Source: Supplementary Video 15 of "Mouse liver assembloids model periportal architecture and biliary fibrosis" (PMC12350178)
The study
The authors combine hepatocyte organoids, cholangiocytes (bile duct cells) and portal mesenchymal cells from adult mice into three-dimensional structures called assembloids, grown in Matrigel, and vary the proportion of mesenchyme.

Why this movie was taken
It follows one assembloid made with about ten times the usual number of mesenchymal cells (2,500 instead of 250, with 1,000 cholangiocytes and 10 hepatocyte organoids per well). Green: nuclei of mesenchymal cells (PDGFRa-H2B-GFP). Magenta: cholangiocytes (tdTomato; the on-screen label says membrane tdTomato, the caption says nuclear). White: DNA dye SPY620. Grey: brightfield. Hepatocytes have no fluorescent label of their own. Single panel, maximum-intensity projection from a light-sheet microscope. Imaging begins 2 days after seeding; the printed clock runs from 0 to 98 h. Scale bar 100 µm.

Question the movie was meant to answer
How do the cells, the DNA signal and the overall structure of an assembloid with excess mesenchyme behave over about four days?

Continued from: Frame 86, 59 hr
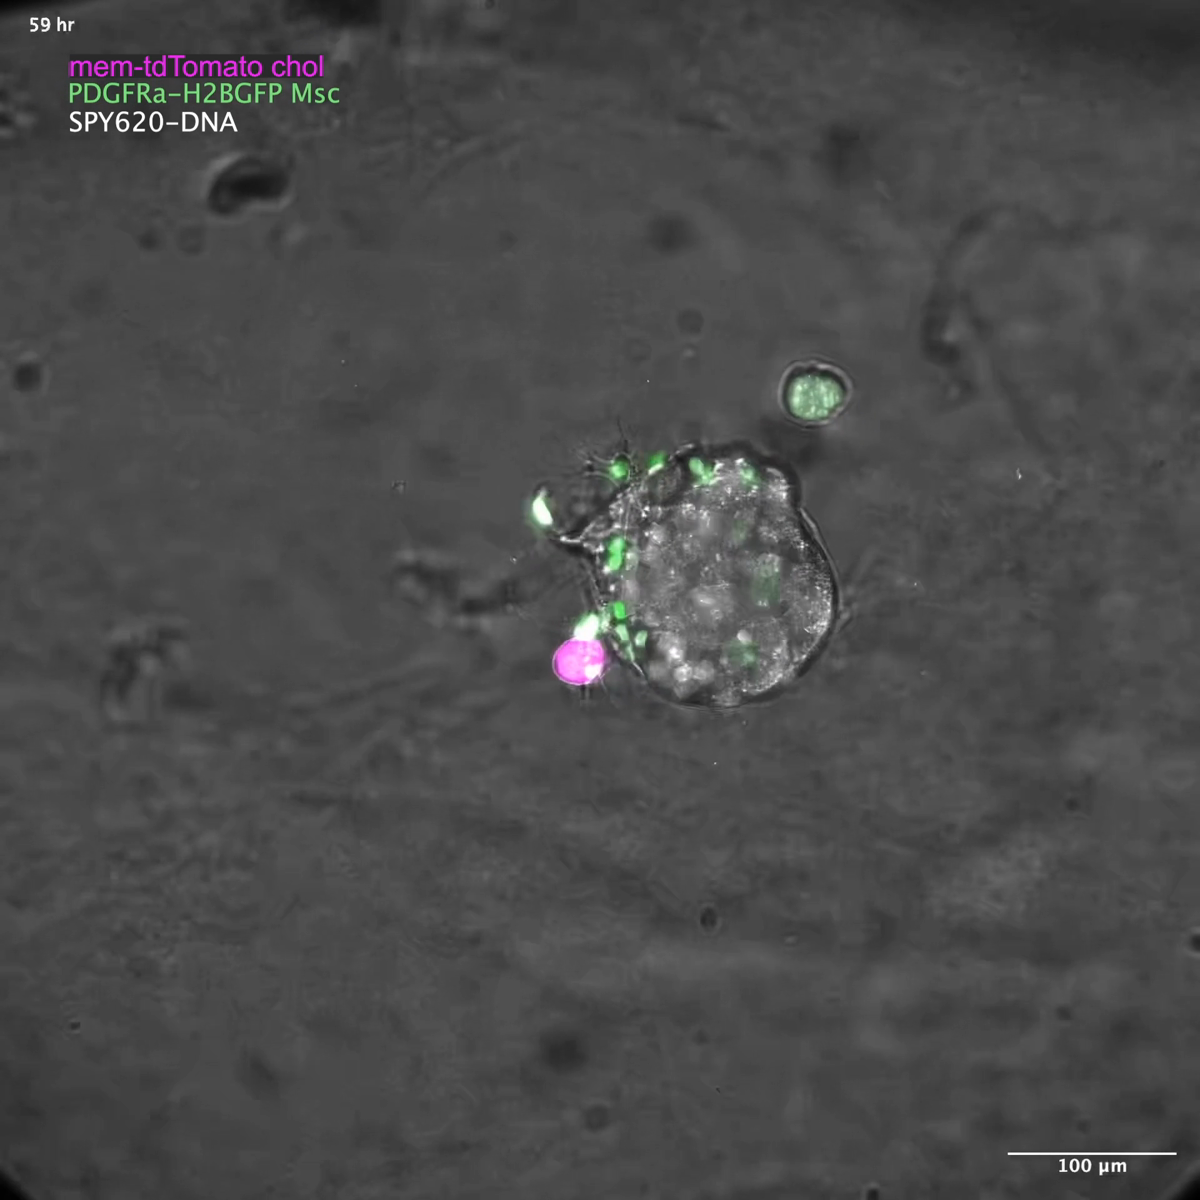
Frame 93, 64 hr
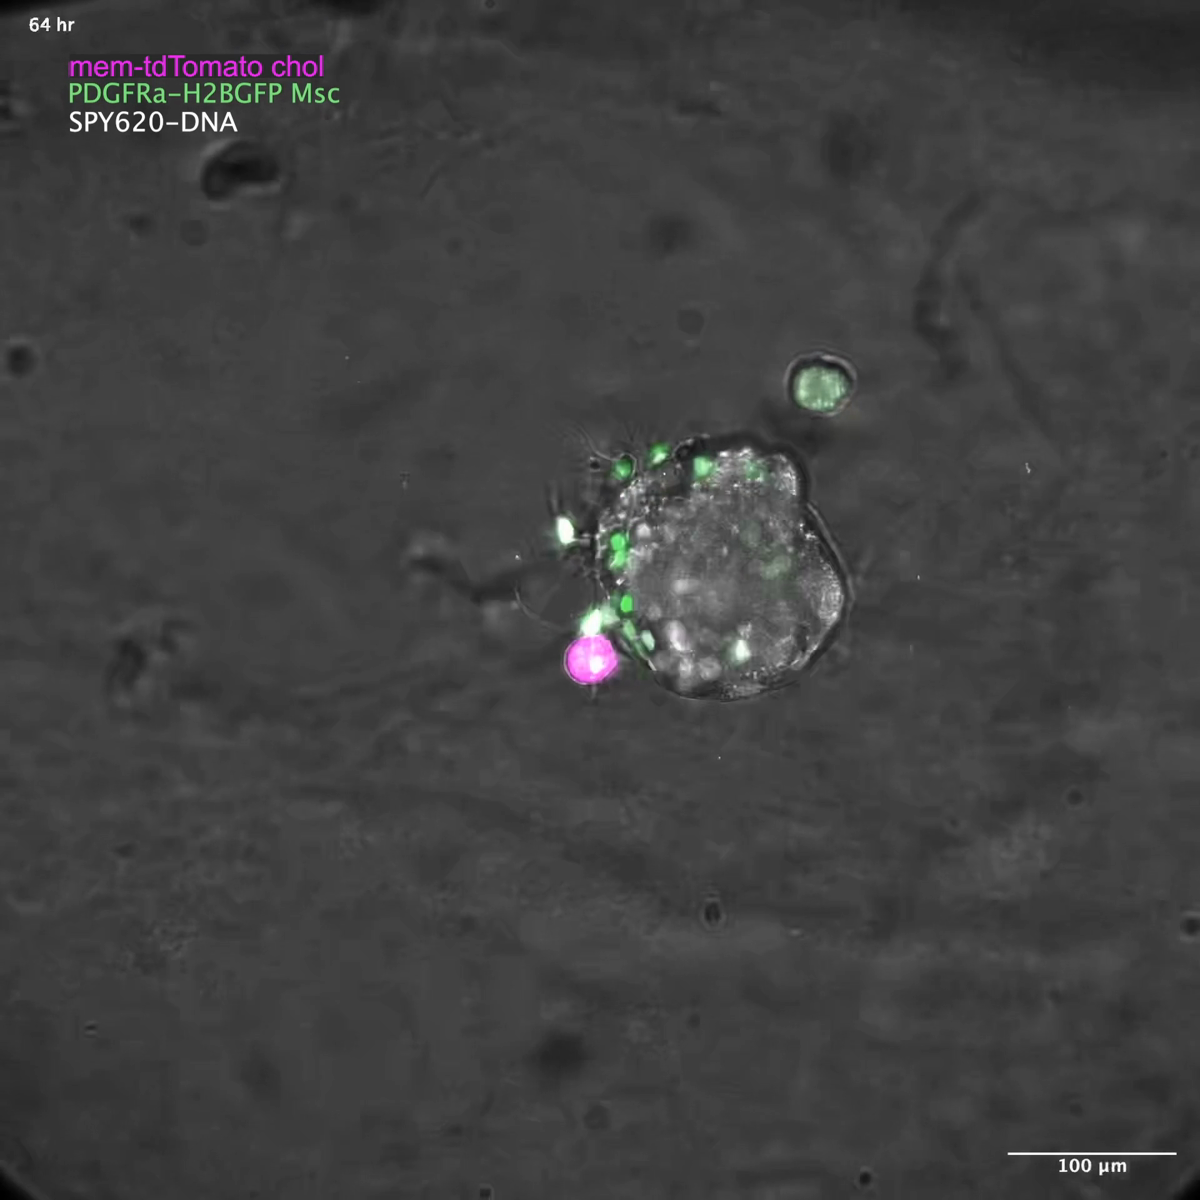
The long-stalked mesenchymal cell has snapped back toward the organoid, continuing the shift from invasion to contraction. Its pointed base persisted to 61 h, but by 62 to 63 h it had collapsed into a rounded flank joined to the cell by a short link. Its H2B-GFP nucleus is now roughly 20 µm from its 59 h position relative to the organoid, with over half of that covered between 61 and 63 h. That sudden change suggests an anchor gave way under actomyosin tension. The cell also lengthened a process beyond its nucleus by 62 h, arguing against death, although its nucleus remains compact and DNA-bright. Near the cholangiocyte, a thin curved process has become clearer, so probing of the gel continues.

The groove between the organoid's upper and side bulges has sharpened without a visible mesenchymal nucleus in it, making epithelial remodelling or rotation as plausible as local pulling. Deep below, a diffuse H2B-GFP/DNA patch became compact and bright only at 64 h; mitosis, death or changed depth could explain it. The cholangiocyte remains rounded.

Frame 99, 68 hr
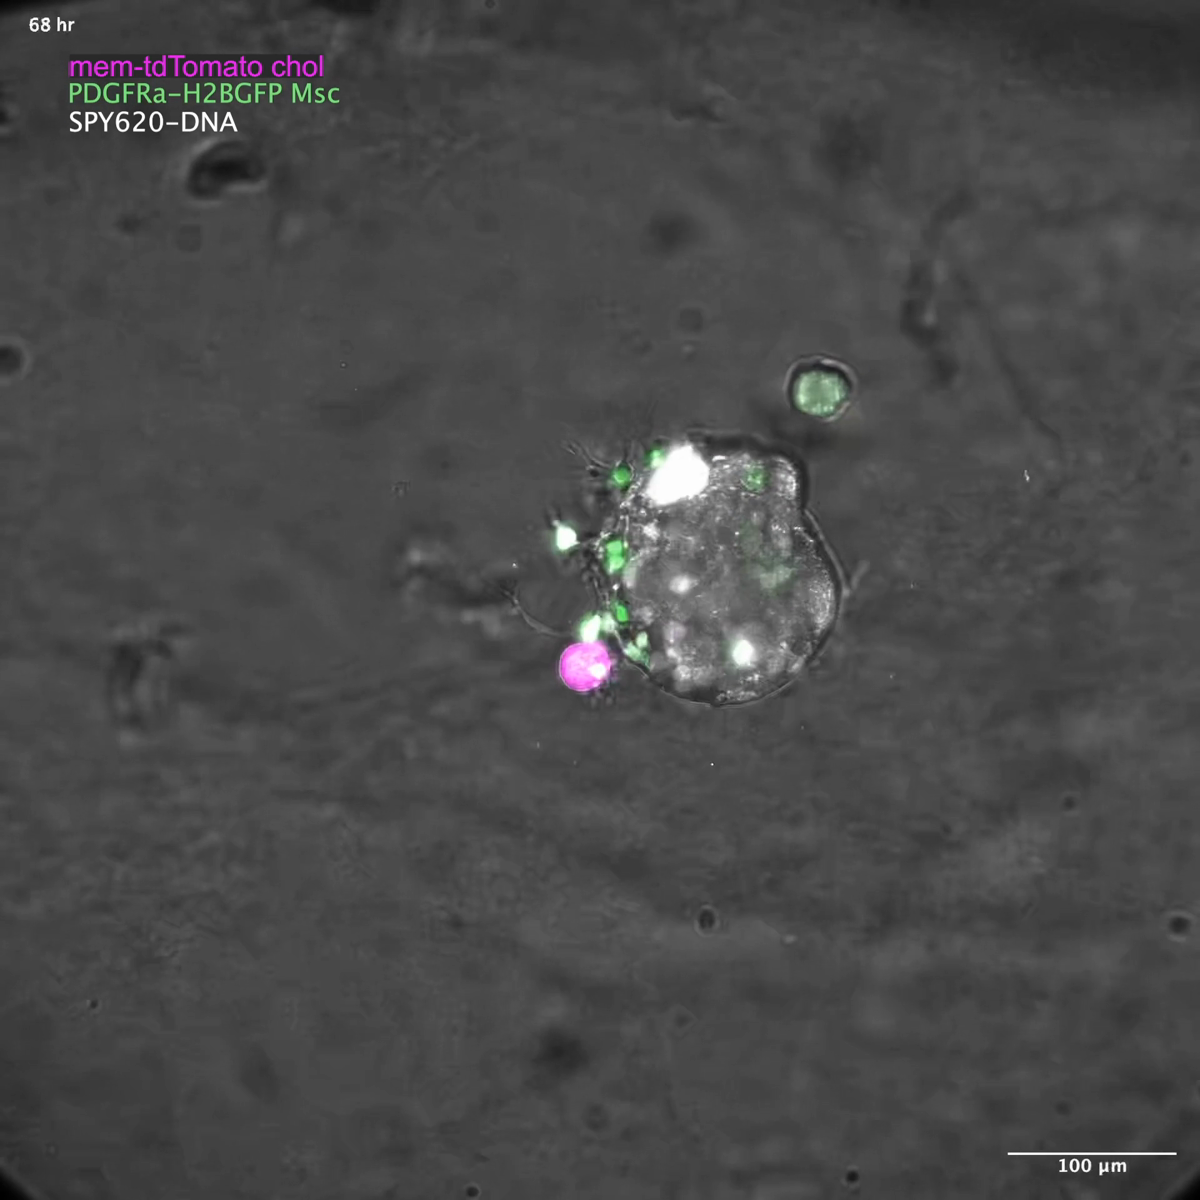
Cells at the organoid's upper edge, just beneath the upper mesenchyme, have probably begun to die, the first strong sign of local failure here. Pale SPY620-DNA signal gathered at 66 h between the upper mesenchymal nuclei, as the rim there became lumpy. By 67 h it was a saturated mass roughly 35 µm long, and its area grew by about a third by 68 h. That is too large for one normal nucleus and suggests several cells losing membrane integrity or dye efflux and exposing chromatin. Which cells is unclear: at 66 h a GFP-positive body lay within the pale patch and an H2B-GFP nucleus at its edge, so mesenchymal cells may be dying with, or instead of, hepatocytes. The mass now hides both. Whether mesenchymal tension contributed is a guess, and a dye aggregate remains possible.

The deep compact DNA/GFP body has stayed bright and rounded up over four hours without splitting, making death likelier than mitosis.

Mesenchymal probing continues: the curved process near the cholangiocyte now ends in a fork, and a spike has re-emerged from the opposite flank. The cholangiocyte remains rounded, and the organoid keeps its overall size.

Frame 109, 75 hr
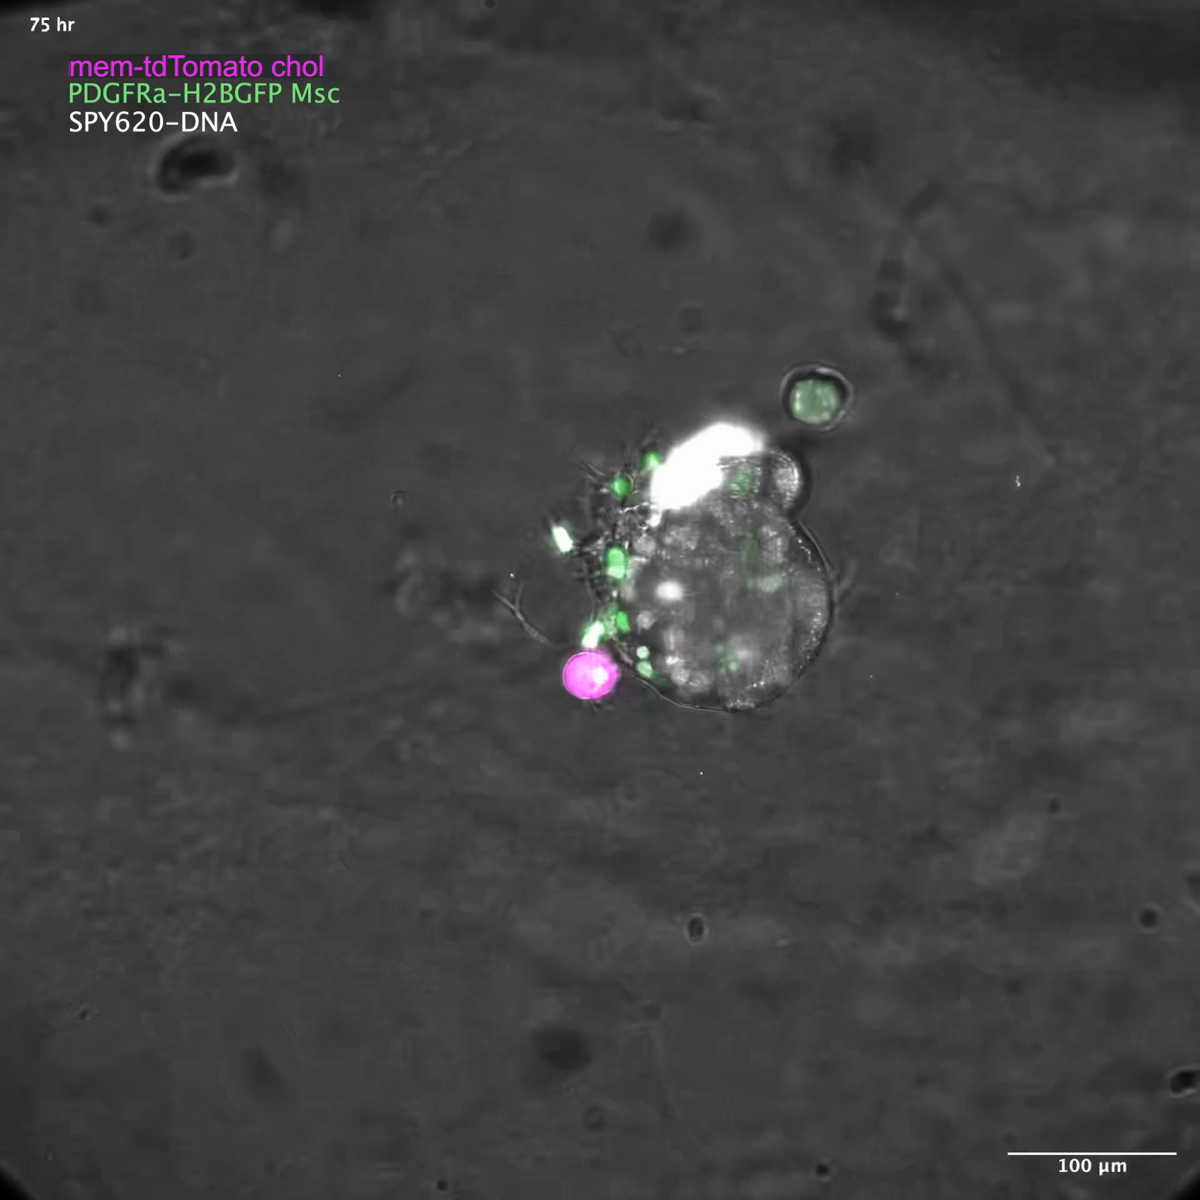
Death at the organoid's upper edge has probably spread to neighbouring cells, while most of the epithelium still holds. The saturated SPY620-DNA mass grew steadily rather than in one jump: its area roughly doubled between 68 and 73 h, extending along the outer rim from 70 h, and then levelled off by 74 h. It now spans about 75 to 80 µm, twice its earlier length. Growth over several hours fits cells rupturing one after another, or released chromatin spreading over the surface, better than one swelling nucleus. Dye aggregation remains possible, and saturation may exaggerate the area. Beside it, the upper-side bulge has become a smooth, rounded lobe, perhaps fluid-swollen or partly separating from damaged epithelium.

The deep compact DNA/GFP body dimmed from 70 h and is now only faint specks. Without daughter nuclei, death followed by breakdown is likely, though it could have left the imaged depth.

Mesenchymal cells stay attached, and the fork beside the cholangiocyte spreads more widely, so probing continues near the dying region's flank. The long-stalked cell's nucleus has narrowed but remains DNA-bright. The cholangiocyte is still rounded.

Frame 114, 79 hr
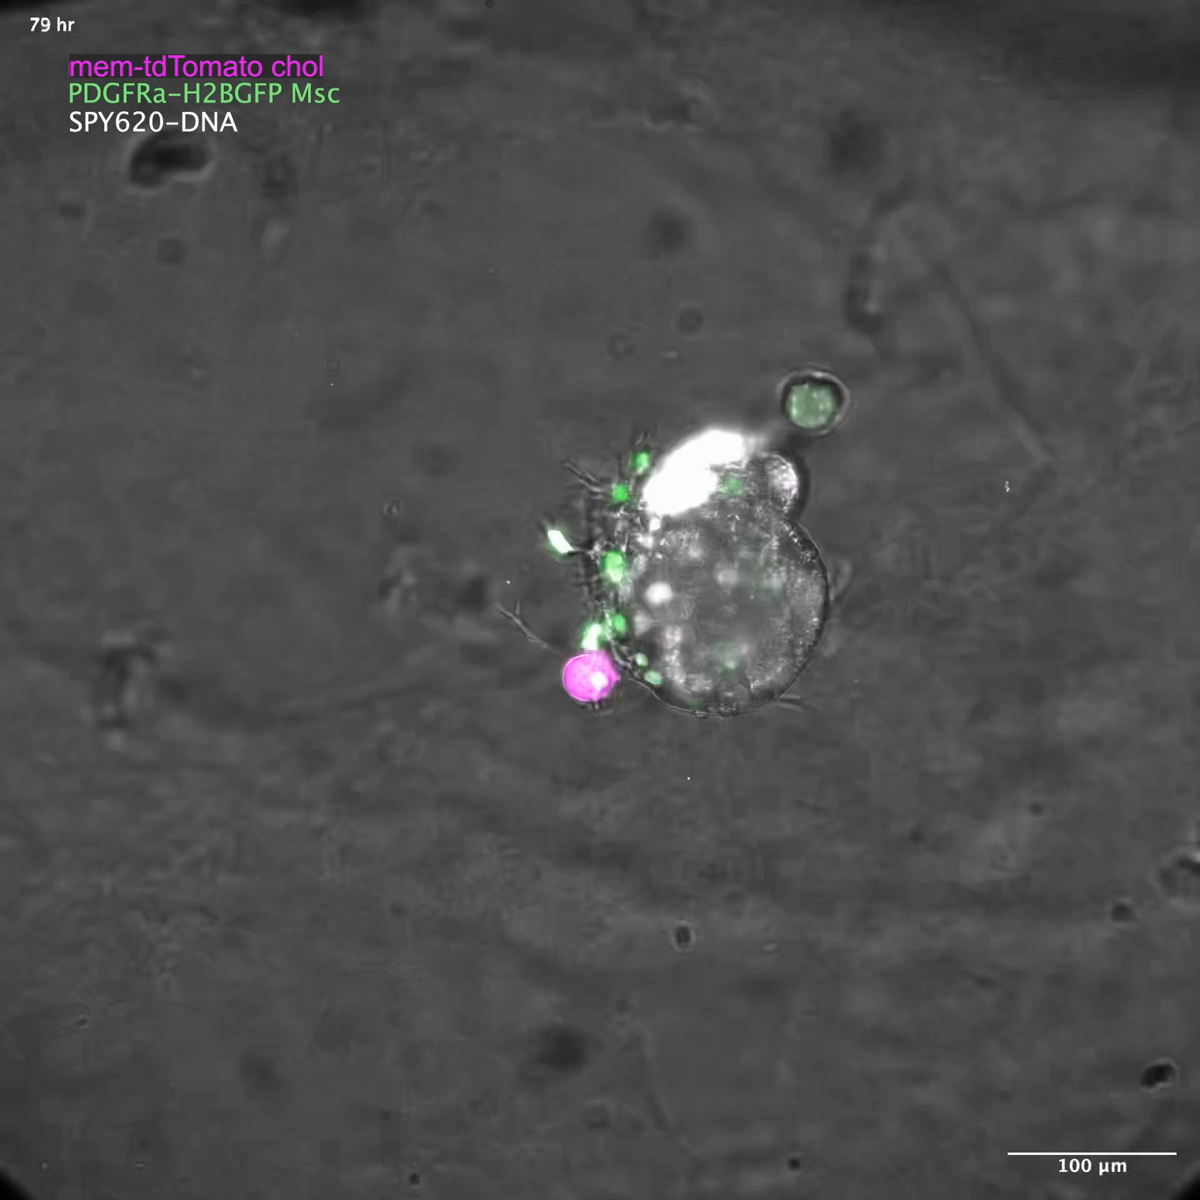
The death at the organoid's upper edge has stopped spreading for now, while the mesenchymal cells beside it resume probing the gel. The saturated SPY620-DNA mass has kept roughly its 75 h extent and has not reached the neighbouring lobe. This fits a burst of rupture that has ended better than a wave advancing steadily through the epithelium. A faint haze trails from its outer end, perhaps chromatin or debris loosening into the gel, though out-of-focus glare could look similar.

The upper mesenchymal cells have lengthened their spikes, and fine straight processes now reach from the organoid's lower edge, so nearby death has not silenced protrusion. Beside the cholangiocyte, the fork swung its arms closer together without gaining reach. Two H2B-GFP nuclei near it have separated by a few micrometres along the hepatocyte surface, consistent with crawling.

Fewer round, pale nuclei are distinct within the organoid, but rotation or depth could explain that. The cholangiocyte remains rounded, and the organoid has not collapsed.

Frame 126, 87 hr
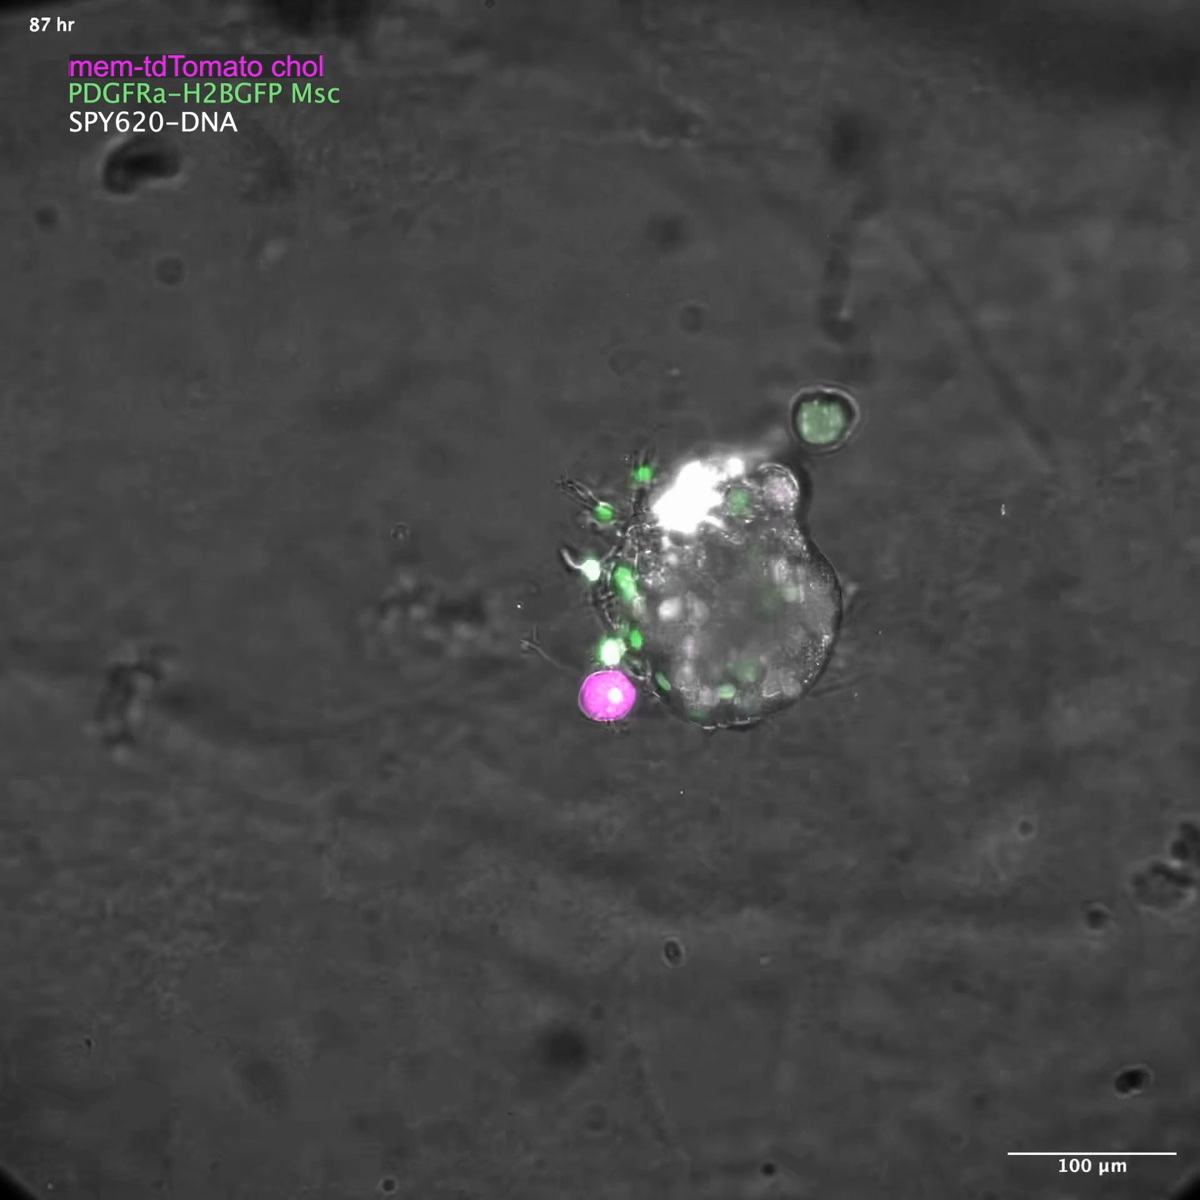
The dying patch at the organoid's upper edge is now breaking up rather than spreading, which supports the idea of a finished burst of rupture. The SPY620-DNA mass thinned at its outer end from about 81 h and has become a ragged clump roughly 55 µm long, with its saturated area down by about a third, so chromatin is probably fragmenting, dispersing or losing dye. Next to it the lobe has shrunk and the groove below has opened into a sloping shoulder, perhaps as epithelium loses volume or is pulled; rotation could contribute.

Mesenchymal cells remain motile. An H2B-GFP nucleus near the cholangiocyte crawled roughly 40 µm along the lower hepatocyte surface, fastest after 84 h, as a fine process lengthened from that edge, so coverage is extending onto sparsely covered epithelium. One upper cell's nucleus moved 15 to 20 µm outward into its spikes by 83 h. The long-stalked cell did the opposite: its nucleus slid about 16 µm inward between 86 and 87 h, leaving a curved arm outside, probably under actomyosin tension. The cholangiocyte remains rounded.

